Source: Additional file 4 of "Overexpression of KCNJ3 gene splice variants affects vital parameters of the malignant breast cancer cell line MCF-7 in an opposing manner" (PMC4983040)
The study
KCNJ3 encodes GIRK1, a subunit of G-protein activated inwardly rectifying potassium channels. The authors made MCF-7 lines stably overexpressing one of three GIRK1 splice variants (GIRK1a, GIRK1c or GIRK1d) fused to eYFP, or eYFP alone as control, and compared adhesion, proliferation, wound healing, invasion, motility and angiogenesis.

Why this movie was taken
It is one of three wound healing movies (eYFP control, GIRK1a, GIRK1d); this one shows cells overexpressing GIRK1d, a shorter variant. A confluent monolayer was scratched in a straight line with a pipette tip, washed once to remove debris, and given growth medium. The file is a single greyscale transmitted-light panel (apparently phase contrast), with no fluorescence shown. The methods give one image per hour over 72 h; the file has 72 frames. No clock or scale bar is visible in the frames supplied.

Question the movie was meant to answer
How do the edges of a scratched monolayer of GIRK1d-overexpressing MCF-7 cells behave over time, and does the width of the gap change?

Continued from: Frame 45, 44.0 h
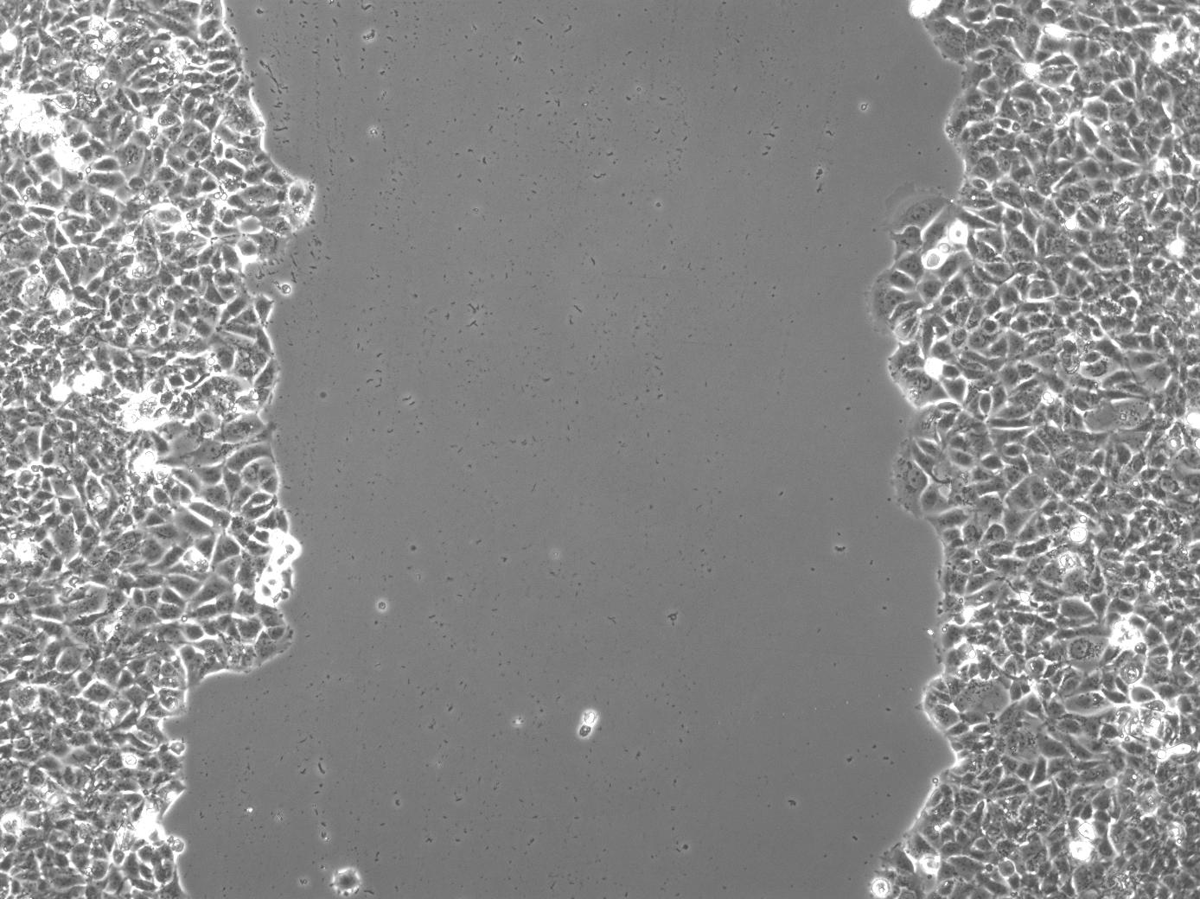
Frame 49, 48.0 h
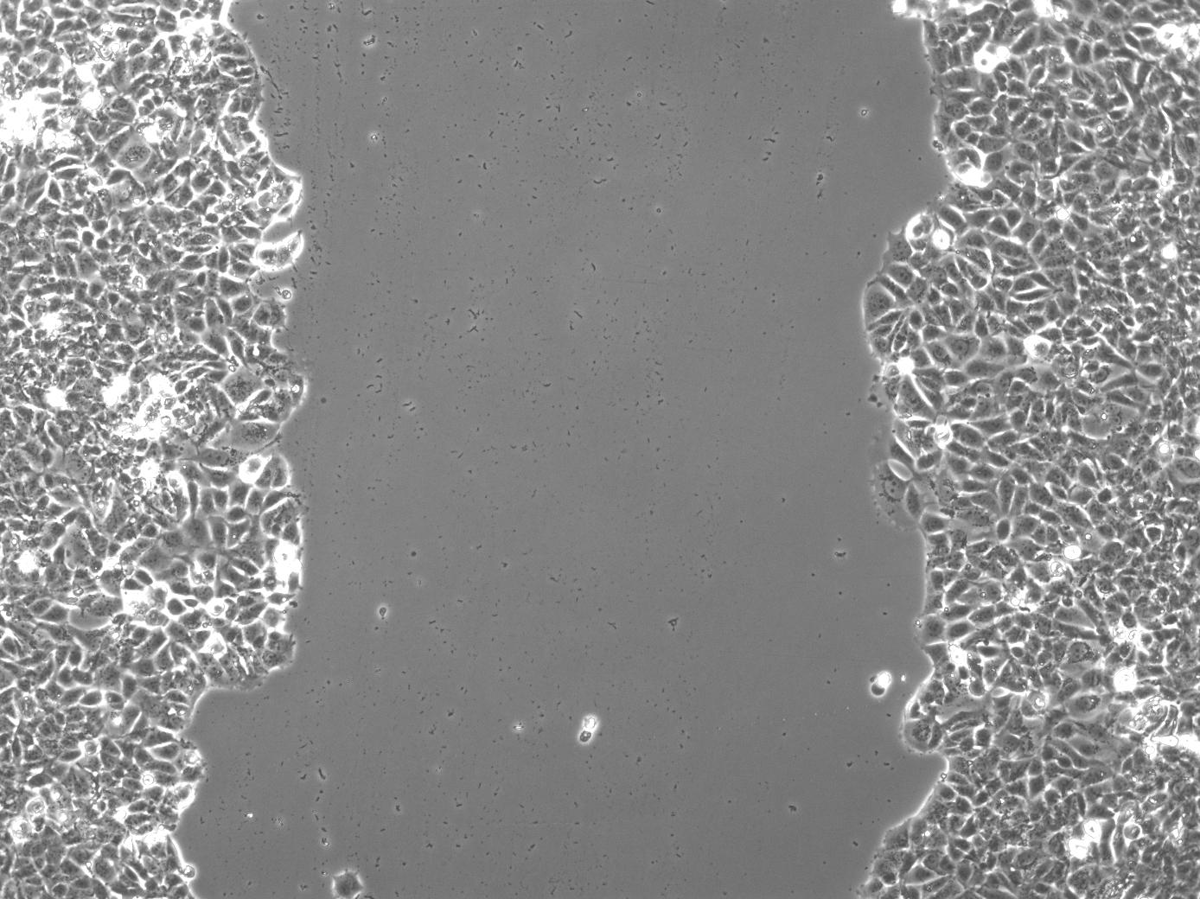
The sheets keep advancing collectively, narrowing the gap by roughly 3 to 5%, while a cell at the front leaves its leading role to divide. In the lobe that absorbed the island, the cell with the broadest lamella shrinks at 45 h, pulls away from its neighbours as a crescent by 46 h, and is a sphere at 47 h. Two parallel dark bars inside the sphere look like separated chromosome sets, so the cell is probably in anaphase. At 48 h a bright body with two dark lobes sits against the sheet's edge, consistent with two daughters rejoining it. Mitotic rounding thus gives up the lamella, and probably its traction, for a time, while neighbours hold the front.

The middle lobe's flat cell keeps its lamella, but a slit-like opening appears just behind it at 48 h. Lower on that margin, a rounded body protrudes at 46 h and the same two-part body lies off the edge from 47 h, probably shed rather than migrating out.

Opposite, the rounded cluster shrinks to a smaller patch beside flat cells. Bright cells partly fill the notch under the upper tip, leaving an opening between them. Farther along, large cells push out a new lobe, consistent with renewed spreading and traction.

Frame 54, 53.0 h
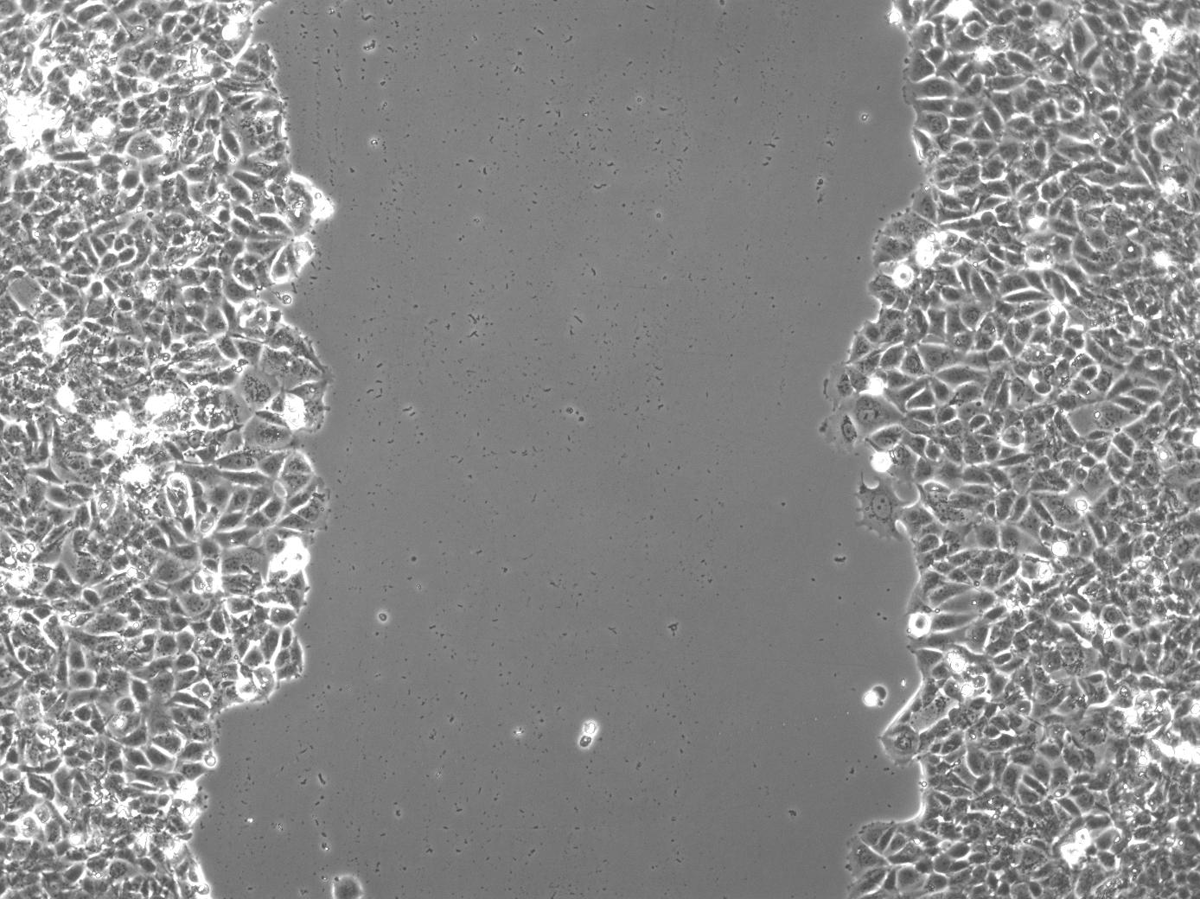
The sheets keep closing as cohesive epithelia, narrowing the gap by about 6%, but a break opens behind one long-lived leader. In the looser sheet's middle lobe, the slit behind the flat, lamella-bearing cell widens into a broad, smooth-rimmed opening by 50 h, when a cell at its rim is spherical. By 51 to 53 h cells from behind divide the space, leaving the flat cell flanked by openings, with spiky processes and a narrower attachment. Forward pull or loss of adhesion by the rounded cell could each open it. The front of the island-absorbing lobe stalls while flat, ragged cells at its lower end push out. Beside it, the pair left by the dividing leader flattens into two small edge cells by 50 h.

In the once-clumped sheet, large, thin cells below the upper tip spread a broad lamella by 51 to 52 h, and their lobe moves out with followers attached. A cell just behind that front turns bright and rounded by 53 h. In the lobe below, a cell round at 48 h gives way to two small, neighbouring cells at 49 h, probably daughters. The bright cluster there persists, so its earlier shrinkage was not lasting re-spreading. Isolated cells stay put.

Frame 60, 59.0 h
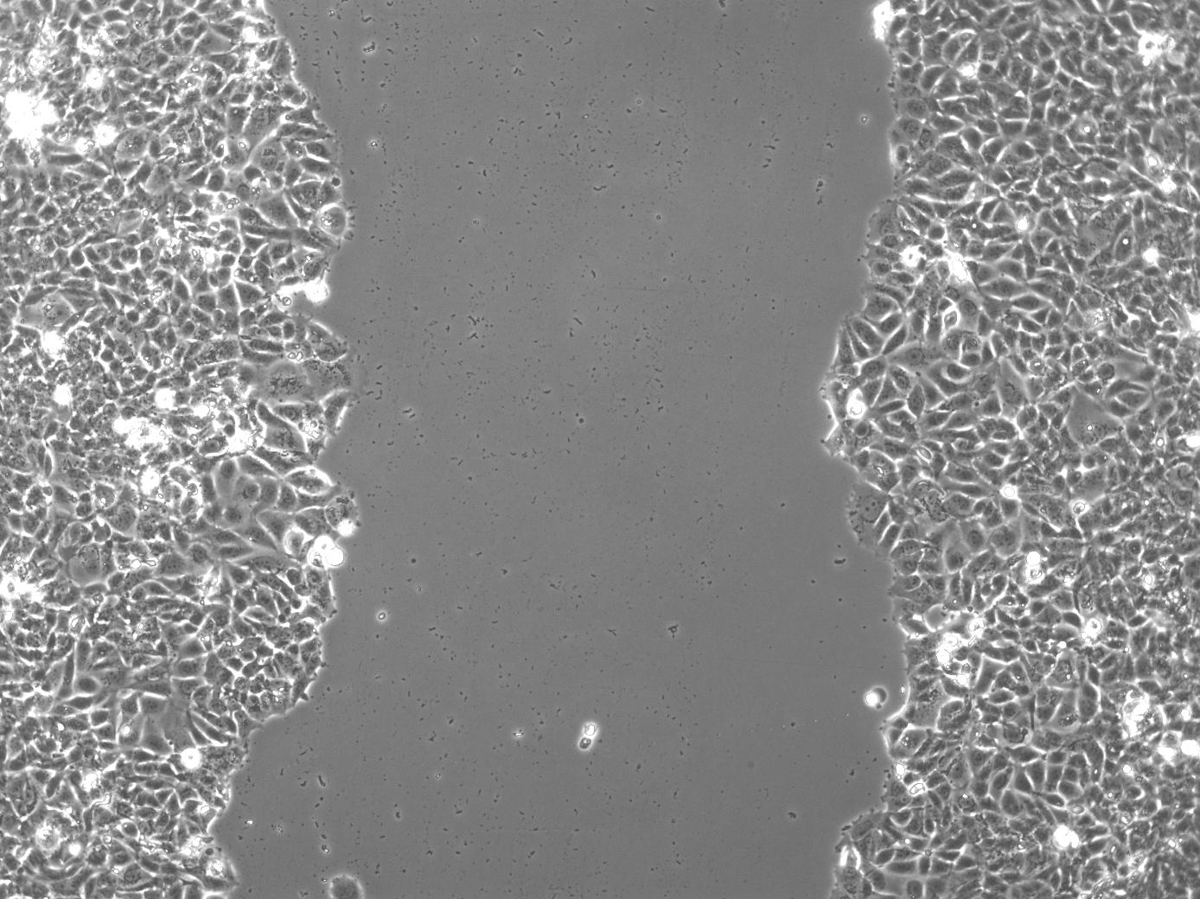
The sheets keep closing collectively, and lagging stretches now catch up while the foremost lobe stalls. The gap narrows by roughly 5 to 10%, least where the island-absorbing lobe faces the opposite sheet. There, the ragged front cells contract into a bright, rounded group at 57 h, and by 59 h the edge is compact but no farther out. Entry into mitosis or loss of grip could each remove leader traction; no daughters are resolved.

Beside it, cells fill most of the space behind the spiky flat cell by 55 h, and it regains a broad lamella by about 57 to 58 h. This supports the idea that uneven support had narrowed its attachment. Lower on this margin, cells fill the deep bay by about 58 h.

In the once-clumped sheet, the rounded cell behind the front shrinks to a narrow, bright body at 54 h and leaves a granular bright patch at 55 to 56 h. That fits blebbing or loss of a cell at least as well as division. The upper margin advances until its tip no longer stands out, and a ragged lamella extends from the lower lobe at 55 to 57 h, with followers attached. The bright cluster there persists, carried outward with the edge. Isolated cells still do not travel.

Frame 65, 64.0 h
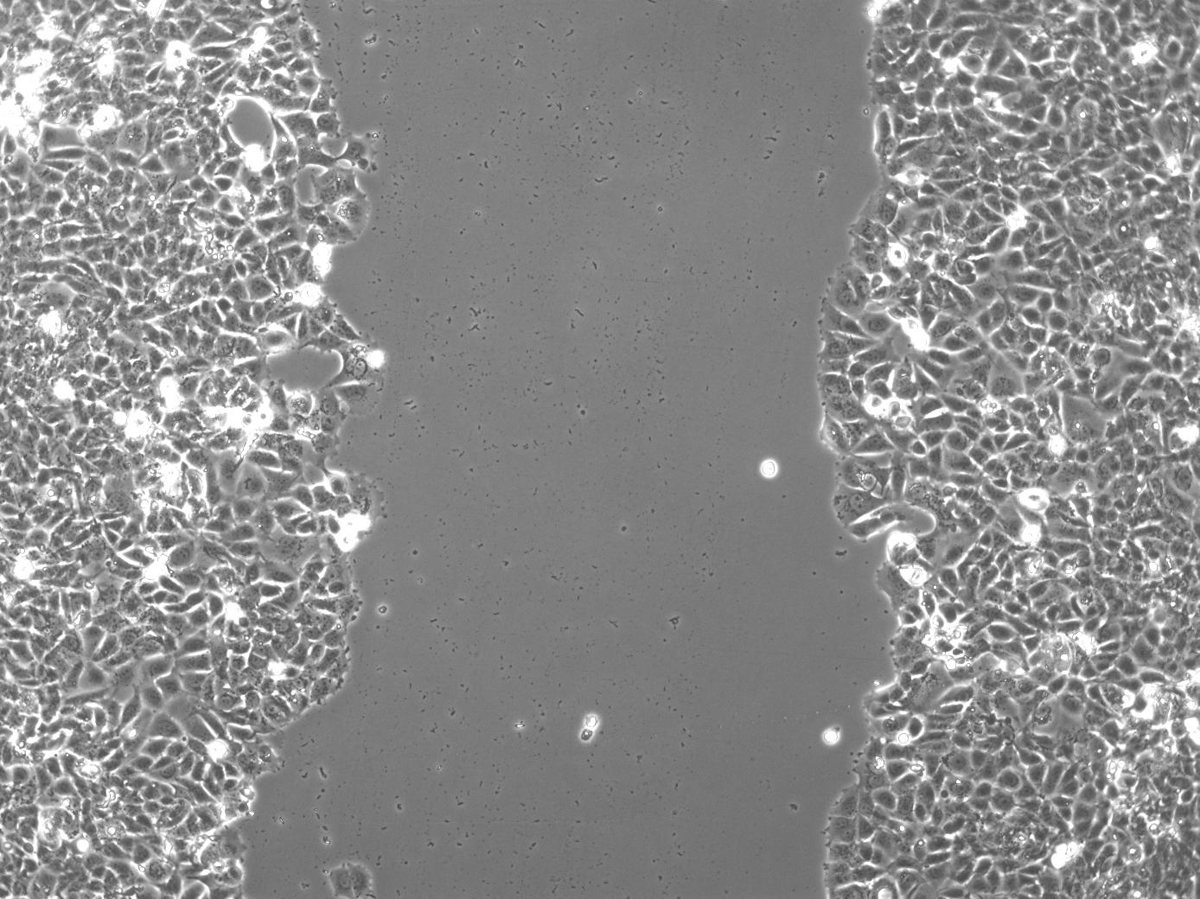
The sheets keep advancing collectively, narrowing the gap by roughly 5 to 8% along most of its length, but they tear more widely behind their edges. In the once-clumped sheet, a large, thin cell just behind the front is still spread at 60 h. At 61 h small openings flank it, and by 62 h it has given way to a smooth-rimmed hole beside bright, contracted cells. It probably retracted or detached while front cells pulled outward, though death is possible. The front stays attached at both ends of the hole and edges outward.

Unlike the 37 h opening, this one has not resealed by 64 h. Another opens behind the upper margin between 63 and 64 h, and a bright-rimmed gap parts cells in the opposite middle lobe. Stretched cells may be outpacing resupply from behind.

The island-absorbing lobe barely moves while the margin above it catches up. A rounded cell appears in the gap, a few cell widths off the looser sheet, within an hour of 59 h and already isolated. That is too fast for crawling, so it probably settled from the medium or was shed from the nearby edge. It has not spread by 64 h.

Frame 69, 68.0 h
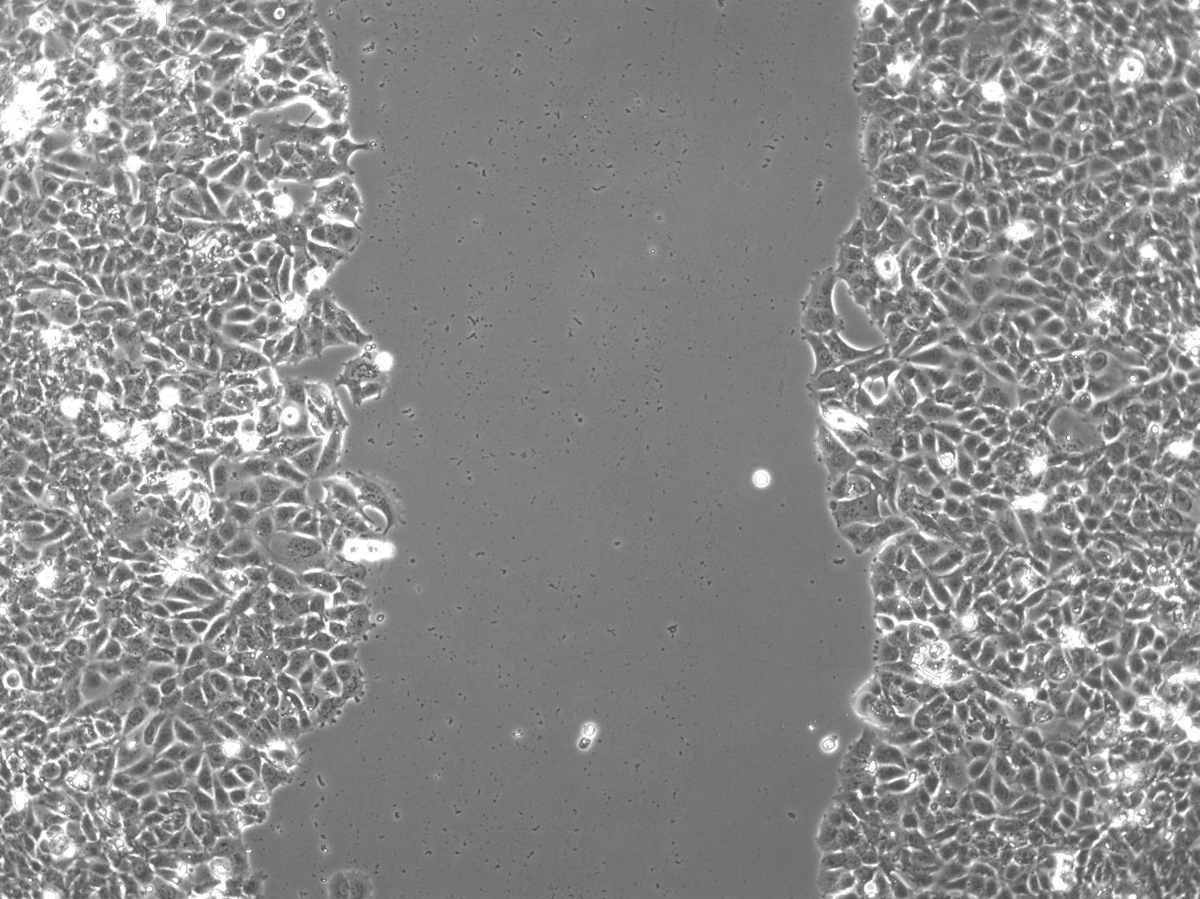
The sheets still advance together, but a division and stretching at the edge cost some cohesion. In the once-clumped sheet, the cell at the lower end of the persistent hole rounds by 66 h into a bright, two-part body with paired dark arcs, probably late mitosis. By 67 to 68 h two small flat cells lie in its place beside the front cell. They no longer span to the sheet below, so the hole opens into the gap as a cleft. Mitotic rounding under tension probably broke that attachment. The front cells now hang on mainly through their upper neighbours, while cells from behind fill part of the space. The hole farther up shrinks to a slit, and the middle-lobe gap opposite closes within 1 to 2 h, so breaks can still heal by spreading and rejoining.

The island-absorbing lobe, stalled earlier, pushes out again by 67 to 68 h as its large edge cells flatten and stretch. A smooth-edged tear opens just behind them, with a bright, rounded cell at its rim at 67 h, so tension, cell rounding or both could cause it. A fan-shaped lamella also spreads beside the bright cluster opposite.

The gap narrows by about 2 to 8% but stays wide. The settled cell remains round, without clear spreading or crawling.

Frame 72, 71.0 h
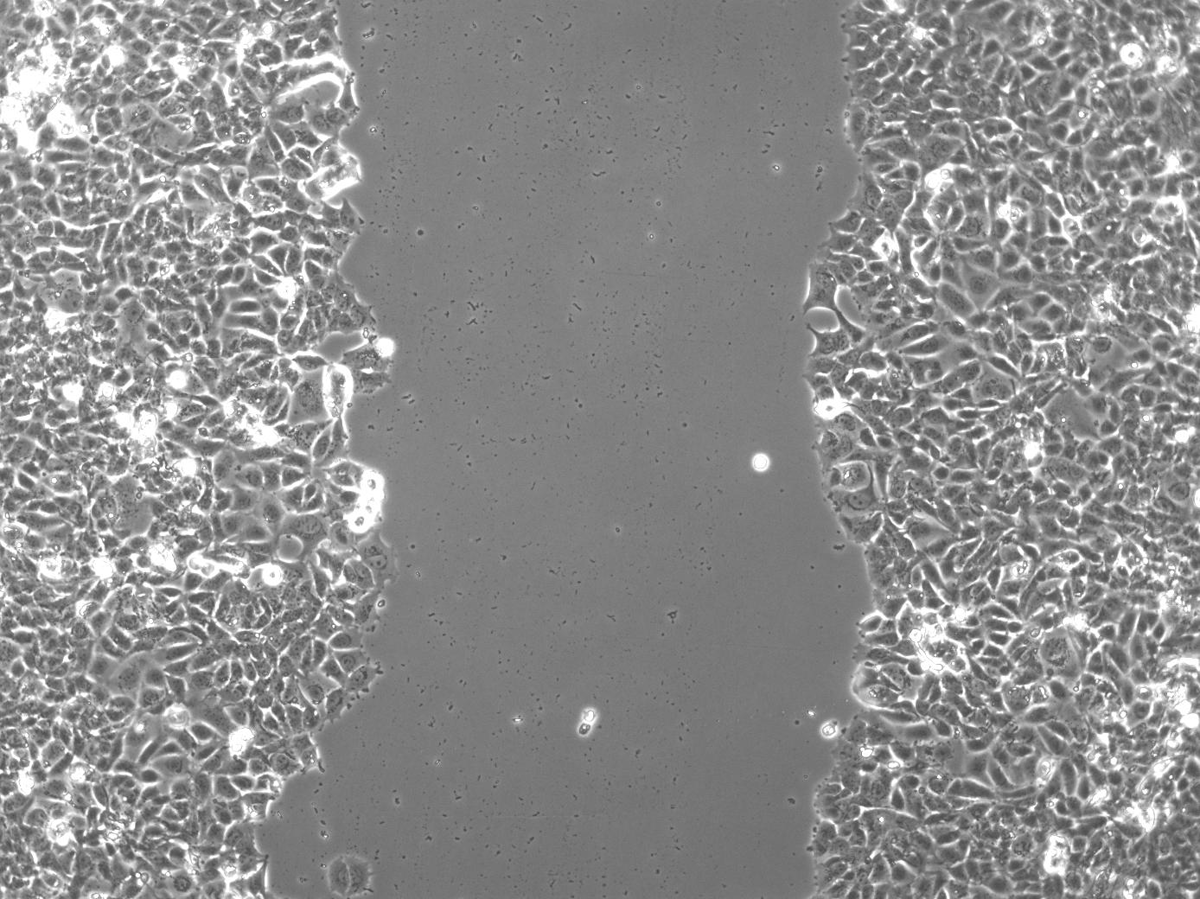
The sheets end the movie still advancing as cohesive epithelia, but gains at the active lobes are partly lost to contraction. Beside the bright cluster, the fan-shaped lamella holds at 69 h, turns ragged at 70 h and is gone by 71 h, leaving rounded, bright cells in its place. The cluster shifts with it, perhaps dragged by the retracting cell, while a flat cell spreads onto the vacated edge. Edge cells in the lobe higher up also contract by 70 h; lost adhesion or entry into mitosis could explain either.

The cleft narrows to a pocket as neighbours spread into it, so this break is healing from behind. In the island-absorbing lobe, the tear shrinks, but a second opening forms nearer the edge by 71 h and the front stalls, consistent with continuing tension.

The gap narrows by only about 0 to 5% and remains wide after 71 h. The settled cell stays round, so closure depends on the sheets; GIRK1d's effect still requires the control.

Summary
MCF-7 cells overexpressing GIRK1d close the scratch slowly, as two cohesive epithelial sheets. In the first 4 h, most rounded, damaged edge cells re-spread and rejoin neighbours. From about 8 h both fronts advance at a roughly steady pace and by similar distances. Large, thin edge cells with lamellae come to lead some lobes, while compact followers stay attached. This probably reflects integrin-based traction transmitted through junctions, with crowding and division adding cells; forces and junctions were not recorded. Probable divisions with visible daughters occur at the edge (47 and 66 h are clearest). The sheet absorbs a small island by 36 to 37 h. Leadership keeps changing as edge cells contract or divide. Openings appear behind the front from about 33 h, the largest after 60 h; most shrink or close as neighbours spread, suggesting tension balanced by repair. At 71 h the sheets remain largely continuous but the gap is still open.

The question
The movie partly answers the question. It clearly shows that the gap narrows without closing. Mean width falls by about 11% at 14 h, 32% at 44 h, 43% at 59 h and 51% at 71 h, with uneven lobes along the way. Both edges stay cohesive, and cells do not scatter across the gap. The 0, 14, 44, 59 and 71 h frames show this best. This movie alone cannot show what GIRK1d does. Measured the same way, the companion eYFP wound narrows by about 62% and the GIRK1a wound by about 93% over the same 71 h, from similar starting widths. The GIRK1d wound is therefore the slowest of the three. Later work by the same group reports faster wound healing in GIRK1a-type cells (PMC5356693). With one wound per line, a slowing effect of GIRK1d is suggested, not established, and migration cannot be separated from proliferation.

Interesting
1. Openings form just behind leading cells from about 33 h, the largest after 60 h. Edge traction may outrun junction strength or resupply, although rounding, dividing or lost cells could also open holes. The eYFP wound also shows late openings, so they are not specific to GIRK1d. I am confident of the openings, moderately of the cause. Traction force microscopy, E-cadherin imaging and a death marker would test it.

2. Isolated cells attach, and some spread, yet hardly travel, and the island moves little until the sheet reaches it. Migration may depend on neighbours. I am confident of the pattern, but few cells were seen and some may be damaged. Tracking sparse cells against sheet cells, with and without E-cadherin blockade, would test it.

3. Leaders can lose their role by dividing. At 46 to 50 h a broad-lamella cell parts from its neighbours, rounds, shows two chromosome-like bars and yields two small edge cells; at 66 to 68 h a division coincides with a broken attachment. Other contractions (around 34, 57 and 71 h) could be lost adhesion or death. I am fairly confident of the divisions, less of their effect on advance. A nuclear marker, a cell-cycle reporter and mitotic inhibition would test it.

